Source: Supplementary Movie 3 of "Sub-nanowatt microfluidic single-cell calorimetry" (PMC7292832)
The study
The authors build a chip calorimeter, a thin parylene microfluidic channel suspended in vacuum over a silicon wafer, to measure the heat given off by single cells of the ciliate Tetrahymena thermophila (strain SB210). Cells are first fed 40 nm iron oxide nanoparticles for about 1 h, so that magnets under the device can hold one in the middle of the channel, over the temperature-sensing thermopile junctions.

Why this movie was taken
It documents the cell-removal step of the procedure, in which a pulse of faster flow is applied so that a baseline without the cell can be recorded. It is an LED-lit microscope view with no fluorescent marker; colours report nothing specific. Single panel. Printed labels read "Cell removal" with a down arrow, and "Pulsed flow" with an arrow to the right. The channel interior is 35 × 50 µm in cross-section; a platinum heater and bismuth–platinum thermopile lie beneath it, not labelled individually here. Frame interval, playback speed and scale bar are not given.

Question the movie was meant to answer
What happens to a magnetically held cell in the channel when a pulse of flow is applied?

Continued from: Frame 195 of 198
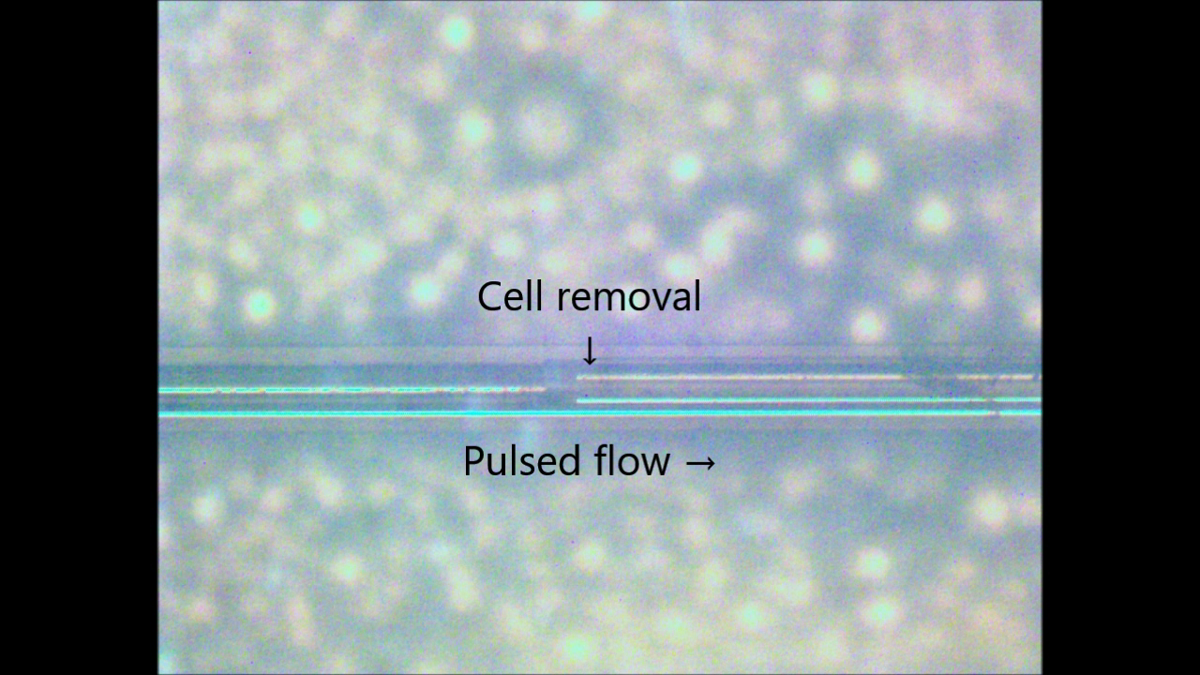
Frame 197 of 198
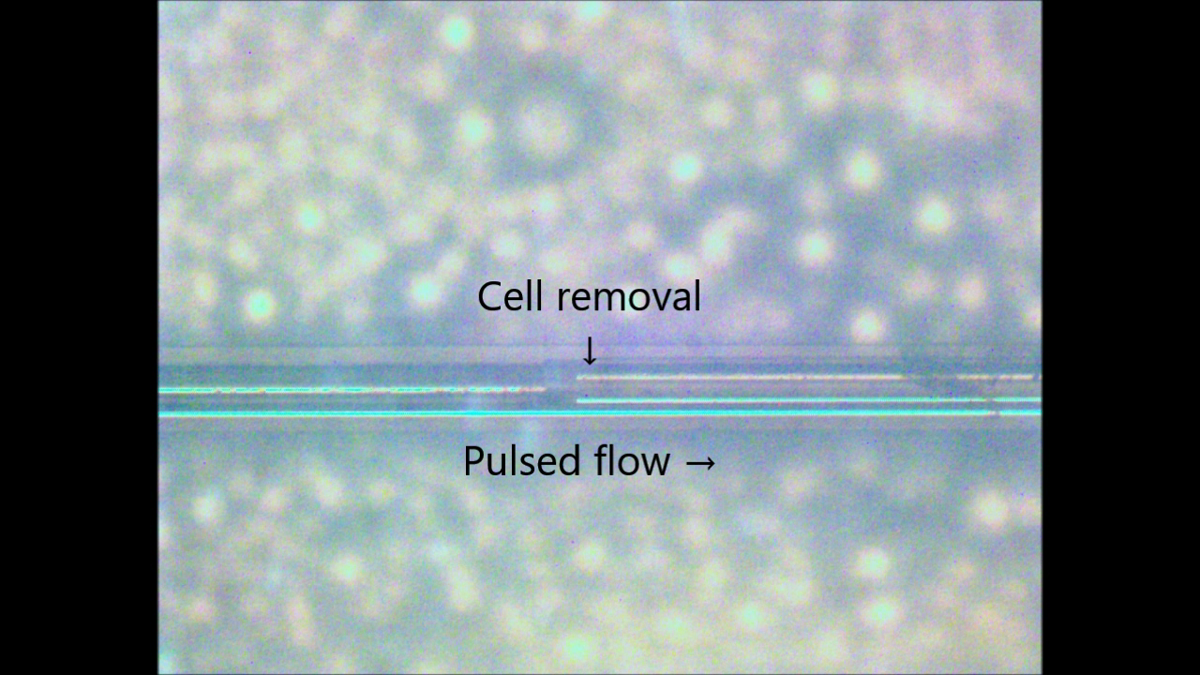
The *Tetrahymena* has not returned: the trace beneath the arrow is still uncovered and the channel in view is empty. Essentially the same image is being shown as at the previous step, so this last interval adds no independent evidence; the case for lasting removal rests on the three successive images without the cell.

The empty trap fits a cell carried out of reach of the magnets, but it cannot show whether flow is still holding the cell away or has already stopped, since nothing in the fluid marks its speed.

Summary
A *Tetrahymena* cell that has taken up iron oxide nanoparticles, probably into food vacuoles, can be held by magnets pulling on its contents. Viscous drag opposes that hold, while ciliary thrust and wall contact may add to or oppose it. Real times cannot be given, because the frame interval is not stated; the image is renewed only about every 24 frames, so the movie holds ten distinct images.

From frame 1 to frame 146 (seven images) a body about as long as the channel is wide stayed under the arrow, hiding the start of a metal trace beside one side wall. This was most likely the held cell: in the study's injection recording, a moving cell hides the same traces and is caught at the same spot. It did not move along the channel by more than about 1 µm between images. Between frames 146 and 147 it disappeared in a single step and the trace became continuous, while the fixed device structures stayed put. The cell had probably been swept away. The site was still empty in the two later images, up to the end, leaving the sensing region without its metabolic heat source, as a baseline requires. Cilia, vacuoles and the cell's outline were never resolved.

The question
The movie answers this partly. The held cell most likely left the sensing region abruptly and did not return before the end. The evidence is the hidden start of the trace in all images through frame 146, against the clear trace from frame 147 on. This fits drag from the pulse exceeding the magnetic hold. The cell's transit falls between two images and is not recorded, so its downstream direction comes from the printed label. No tracer marks the flow, so the pulse's onset, speed and duration, and its causal role, are inferred. The cell's survival is not shown.

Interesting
First, the cell seems to sit off-centre: it hid the trace beside one wall but not the one beside the other, while a faint dimming reached past the middle of the bore. In the injection recording the caught cell hides part of both traces. Cells may thus be drawn toward one wall, where flow is slower, to different degrees, and the pulse needed could vary from cell to cell. Confidence is low to moderate, since a transparent margin could extend unseen. A membrane dye at higher magnification would test this.

Second, the removal arrow points toward the side from which the cell reached the trap in the injection recording. If the pulse runs as labelled, it flushes the cell back the way a cell came in, and a recoverable cell might be reloaded and measured again. The direction of the cell's approach is clear there, but whether flow or swimming carried it is not, and it may be a different cell. Following the cell after release would test this.

Third, the cell was motionless in all seven images, although free *Tetrahymena* swim at about 500 µm per second (PMC8531007) and the cell in the injection recording shifted by about half its length within the trap. The magnets may overpower beating cilia, or the cilia may be slowed; the difference matters because beating contributes to metabolic heat. Seven images could also miss quick jostling. High-speed imaging of cilia alongside heat recording, with deciliated cells as controls, would distinguish them.

